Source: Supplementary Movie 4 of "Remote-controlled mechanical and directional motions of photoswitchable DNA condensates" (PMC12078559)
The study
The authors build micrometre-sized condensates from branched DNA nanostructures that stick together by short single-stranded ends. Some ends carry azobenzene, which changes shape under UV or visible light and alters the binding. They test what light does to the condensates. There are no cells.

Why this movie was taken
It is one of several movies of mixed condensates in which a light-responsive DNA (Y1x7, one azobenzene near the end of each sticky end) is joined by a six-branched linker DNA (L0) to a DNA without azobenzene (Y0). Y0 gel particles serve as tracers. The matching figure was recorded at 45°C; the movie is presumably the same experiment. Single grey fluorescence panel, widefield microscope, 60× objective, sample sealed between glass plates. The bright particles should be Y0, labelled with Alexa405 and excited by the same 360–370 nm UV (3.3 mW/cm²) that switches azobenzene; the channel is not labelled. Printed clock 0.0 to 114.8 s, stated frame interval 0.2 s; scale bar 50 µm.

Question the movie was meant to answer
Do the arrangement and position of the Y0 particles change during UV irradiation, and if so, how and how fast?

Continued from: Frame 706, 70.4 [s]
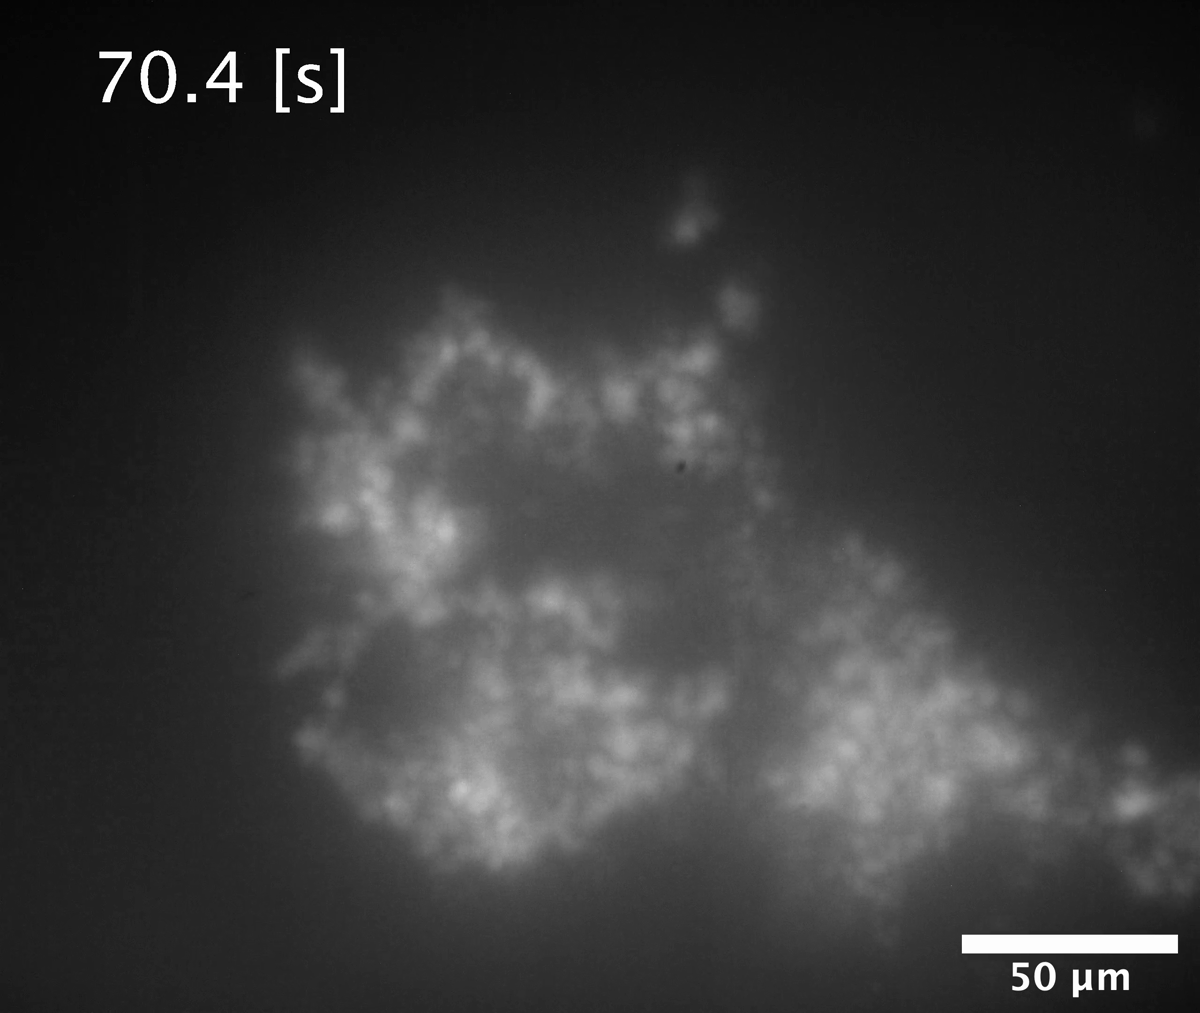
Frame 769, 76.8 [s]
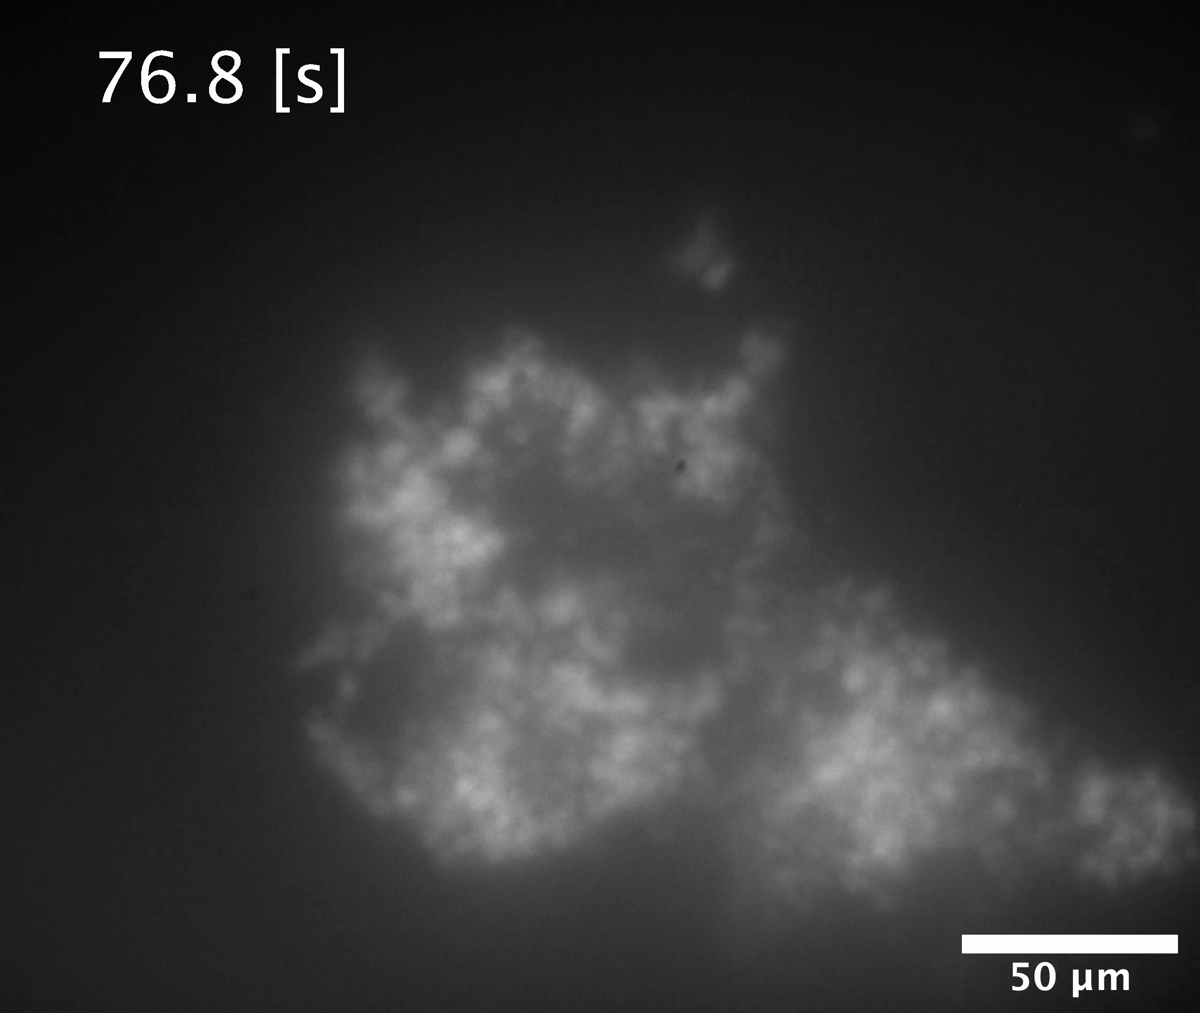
The contraction now carries dense Y0 along with loose Y0, so the UV-softened Y1x7 matrix presumably still flows and transmits tension. The left mass, slow before, moves about 10 µm inward (roughly 1.5 µm/s), while the top-left corner and the crest of the top band travel about 15–17 µm, near 2.5 µm/s. All converge on the lower clump, whose outer edge hardly moves. The central gap shrinks from the left and above but stays open, and the small hollow beneath the crest fills in.

The nearer of the two top tips now looks continuous with the top arm, supporting the connection suspected earlier. The farther tip follows at about 2 µm/s without their spacing growing further, which weakens the loose-link reading.

The tail of the right mass draws in by roughly 8–10 µm, bringing a ring-like Y0 clump into view. The cleft beside the lower clump persists. Blurring in the right mass limits judgement there, but grains elsewhere remain distinguishable, without clear Y0 fusion.

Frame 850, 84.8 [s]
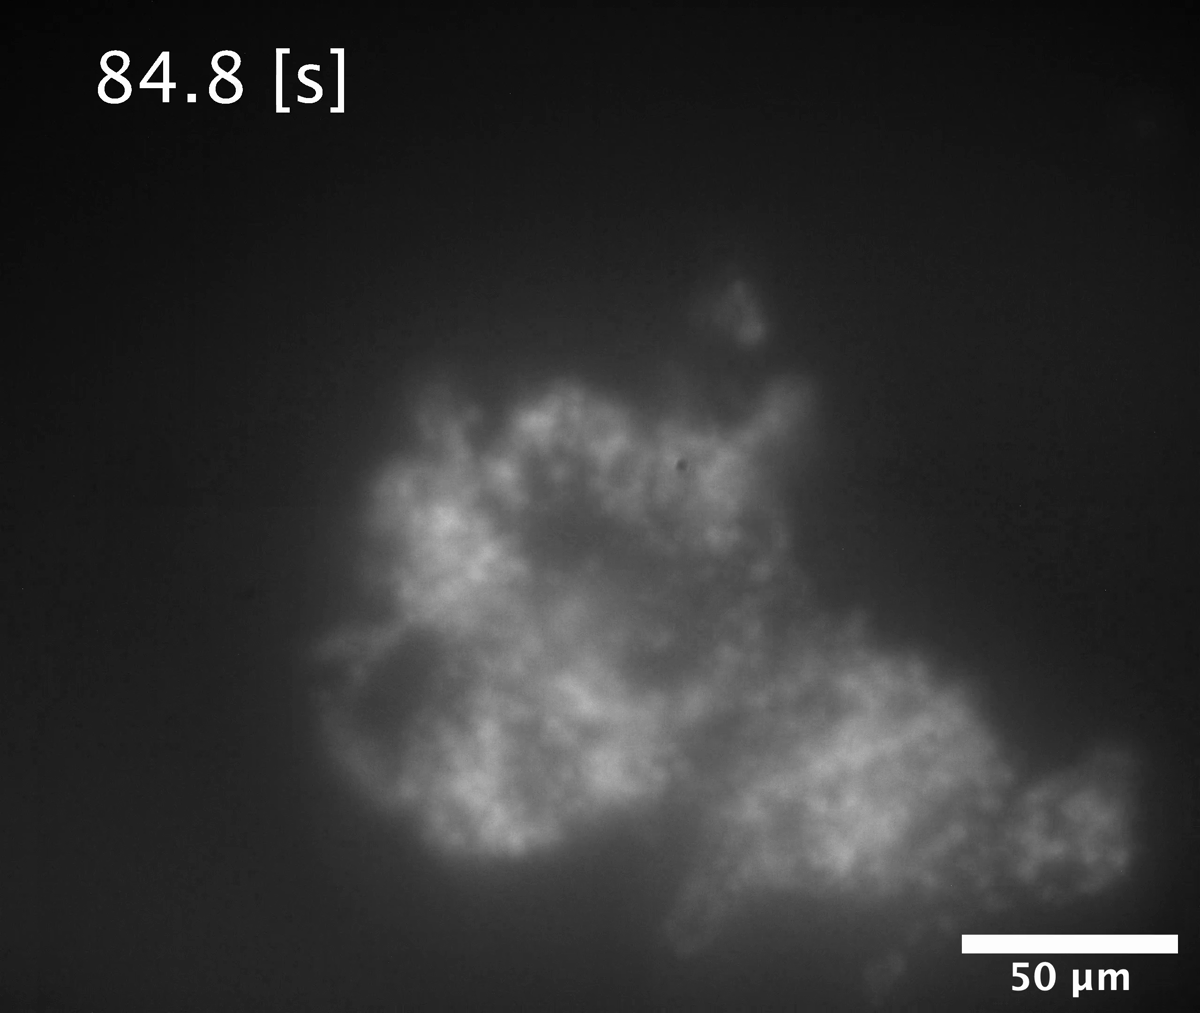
The network keeps closing on the nearly stationary lower clump, now from the right as well, so the UV-softened Y1x7 matrix presumably still flows and transmits tension after 80 s. The top-left corner and crest travel about 15 µm inward, near 2 µm/s, while the denser left mass covers about 7 µm. The central gap shrinks mainly from above, and faint Y0 hazes its middle and right side, though some may lie at another depth.

The ring-like Y0 clump moves about 12 µm and now abuts the right mass, whose outer edge also draws in by about 7 µm. The near edge of the right mass spreads toward the lower clump, narrowing the cleft that had persisted. Faint Y0 appears below it, either drawn in or rising into focus.

The farther top tip keeps pace with the nearer one, further favouring an unseen link. Resolvable grains, including many in the right mass, argue for Y0 packing rather than wholesale fusion.

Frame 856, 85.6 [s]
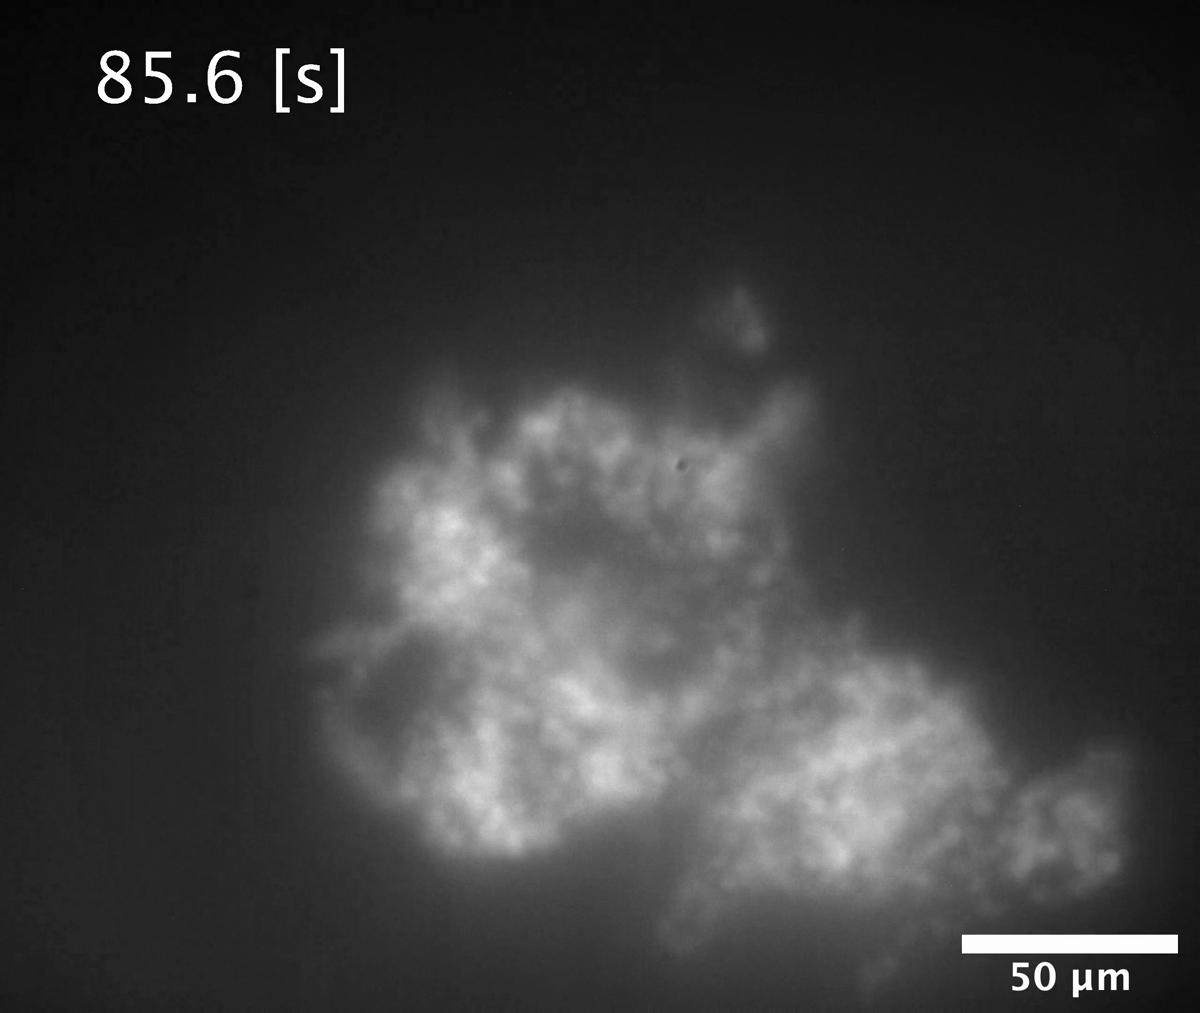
The contraction simply continues over this 0.8 s, with the UV-softened Y1x7 matrix presumably still fluid and no clear break or new bridge in the Y0 network. The crest of the top band and the farther top tip descend by about 1.5–2 µm, and the left mass edges inward by perhaps 1–2 µm, so Y0 is still moving at roughly 2 µm/s. The right mass, its ring-like clump and the faint Y0 beneath both shift together by about 1–2 µm toward the lower clump, which hardly moves. That shared motion suggests the ring-like clump is now mechanically coupled to the right mass rather than merely beside it.

Y0 fluorescence brightens throughout the network and partly falls back within a few tenths of a second while grains keep their places, which points to illumination or video encoding rather than a change in the DNA. The central gap and cleft remain, and the grains give no sign of Y0 fusion.

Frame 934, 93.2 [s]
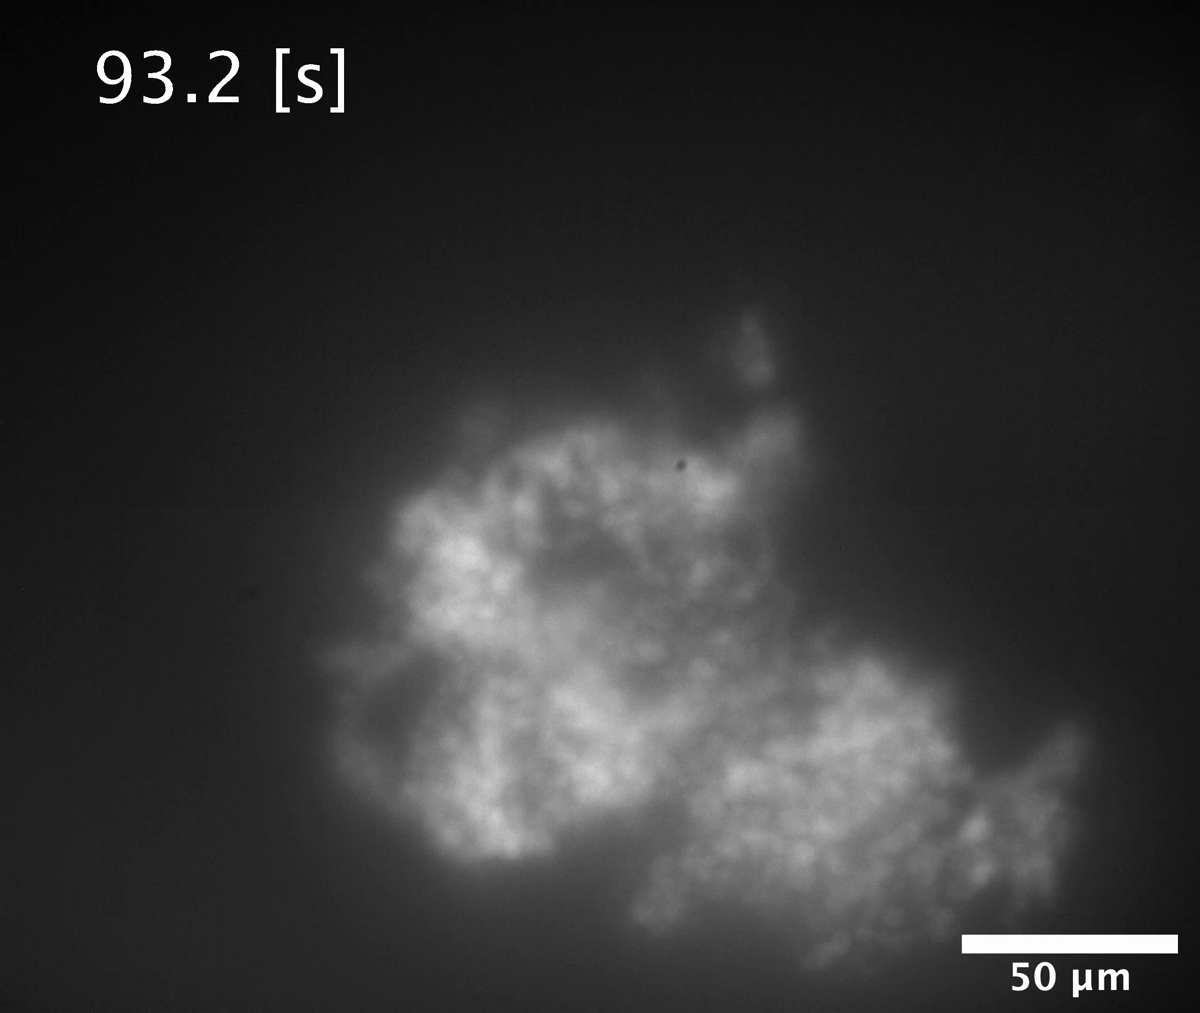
The network keeps packing around the nearly stationary lower clump, but its top is slowing, probably because Y0 is crowding and the remaining openings are small. The crest, both top tips and the nearer arm descend about 6–9 µm, close to 1 µm/s rather than 2. The left mass holds its earlier pace, moving about 7–9 µm, also near 1 µm/s. The outer right Y0 travels 10–14 µm inward, near 1.5 µm/s, so the UV-softened Y1x7 matrix has presumably not rehardened.

The central gap shrinks to a small hollow beneath the crest as Y0 grains occupy its lower right part, though some may lie at another depth. The right mass closes in and the cleft fills from its inner end, leaving a notch at its outer mouth. The ring-like clump follows but loses its closed outline, becoming a looser, pointed arm, which supports mechanical coupling and shows that its grains can rearrange. Grains remain distinguishable in many places, without clear Y0 fusion.

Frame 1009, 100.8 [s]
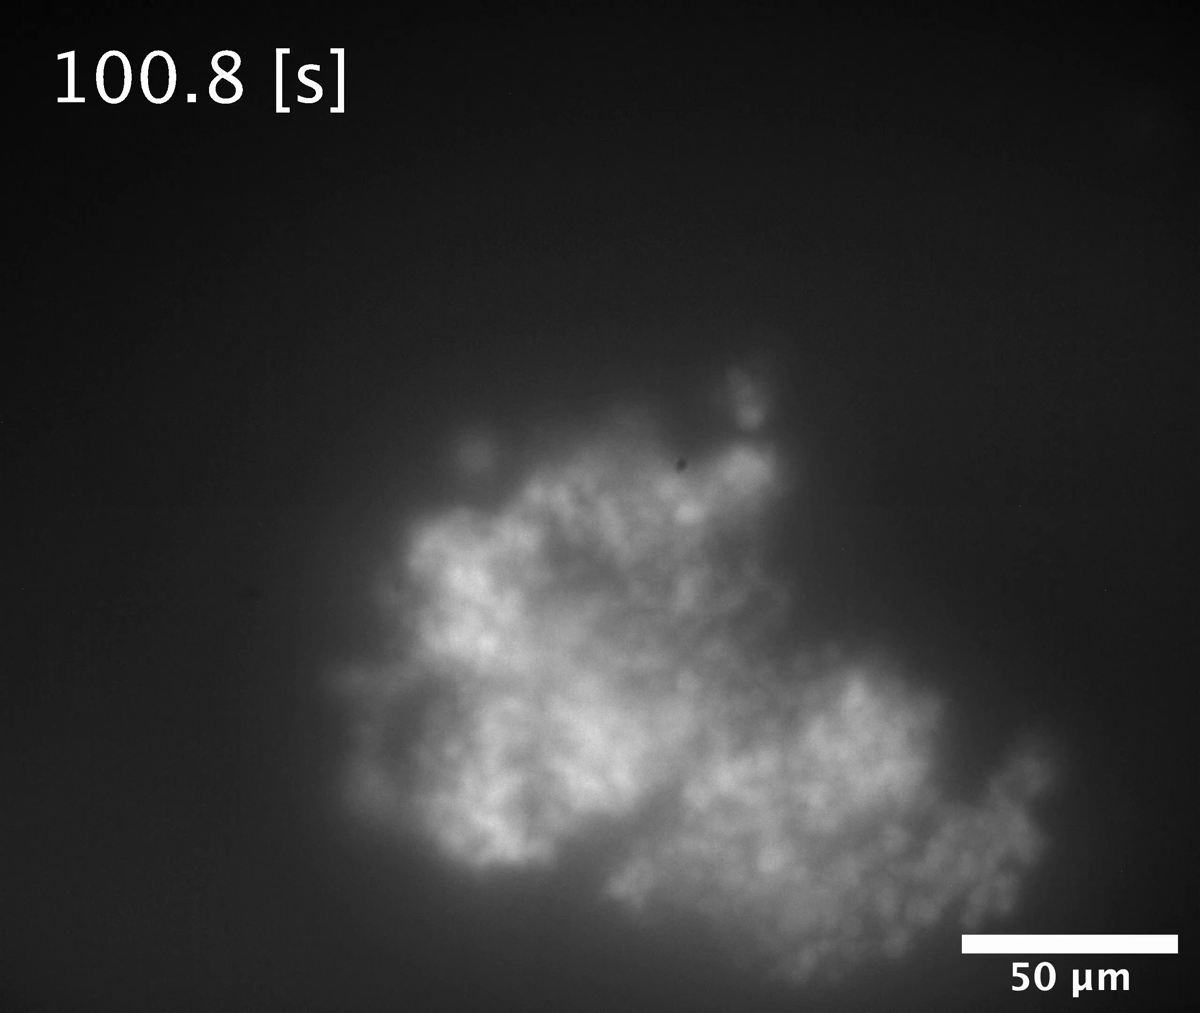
The network keeps packing down, but its outlying Y0 now moves faster than its core, as expected if dense solid Y0 crowds while the UV-softened Y1x7 matrix still transmits tension. The crest and left mass move about 5–6 µm, below 1 µm/s, and the lower clump only about 2 µm. The outer right arm comes in about 11 µm, near 1.5 µm/s. The farther top tip descends about 12 µm and closes part of its gap to the nearer one, which favours a shortening, unseen link.

The right mass shifts toward the lower clump, and its lower near corner swings in about 9 µm, narrowing the outer notch. Its right end moves inward and downward, so it may be pivoting slightly as it docks. A dim seam still separates the two masses, so contact has not become visible fusion. The central hollow and lower-left gap shrink, though blur hides part of both. Grains remain distinct in the right mass.

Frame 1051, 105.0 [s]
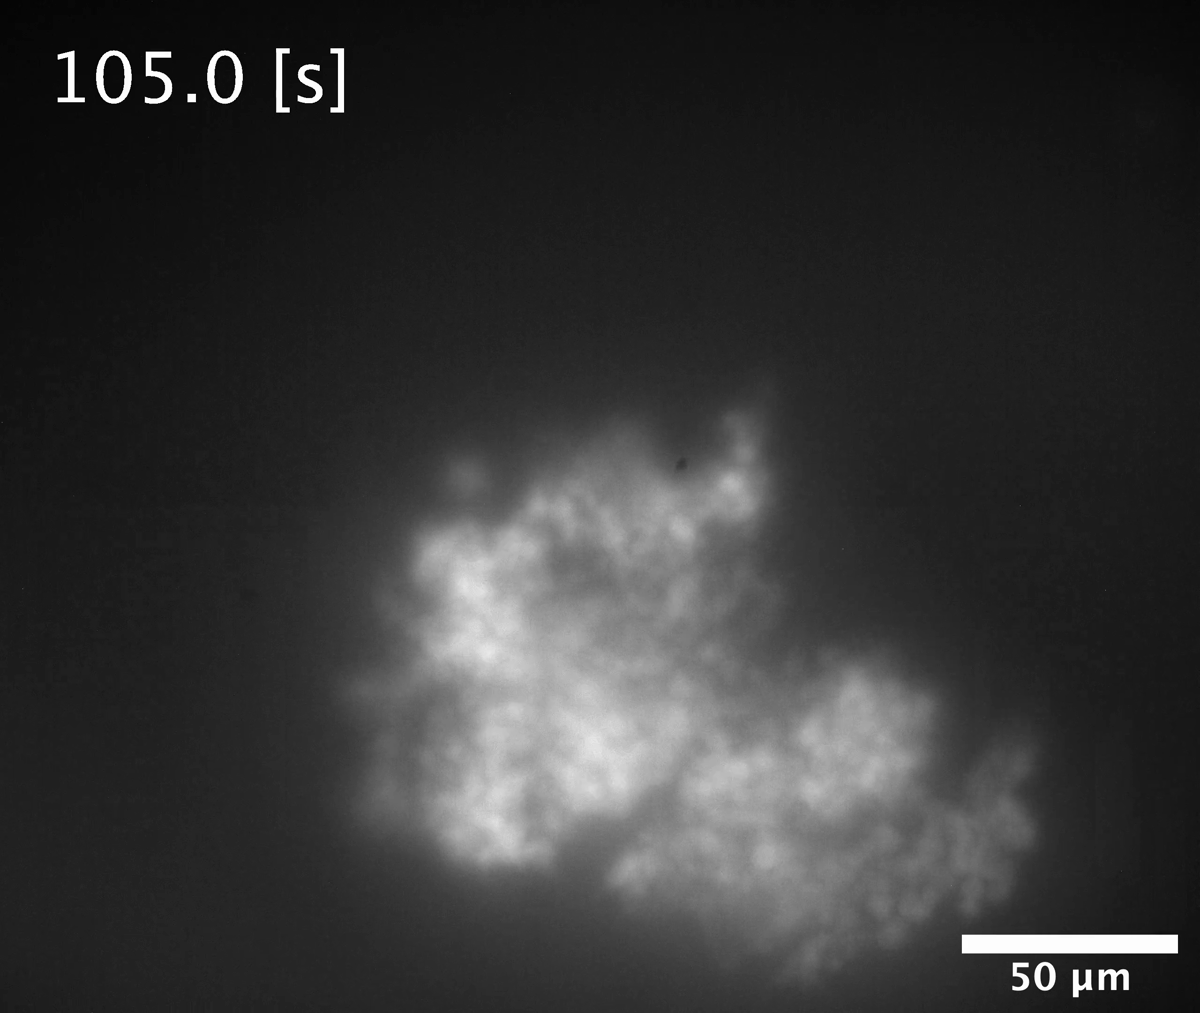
The network is now mostly taking up its last loose Y0, while its dense core has nearly stopped, probably because crowded solid particles resist further packing even though the UV-softened Y1x7 matrix still yields. The farther top tip descends about 7–8 µm and meets the nearer one, which itself moves about 6 µm inward, near 1.5 µm/s. Their gap closes into one continuous spur, which strongly favours the shortening, unseen link suspected earlier; the junction could still overlap in depth.

The faint Y0 at the upper left drops about 5 µm, and the outer right arm comes in about 4–5 µm, slightly slower than before. The crest and left mass move only about 2–3 µm, and the lower clump hardly at all. The near corner of the right mass rises a few µm, but the seam and outer notch remain, so docking has slowed without visible fusion. The central hollow changes little.

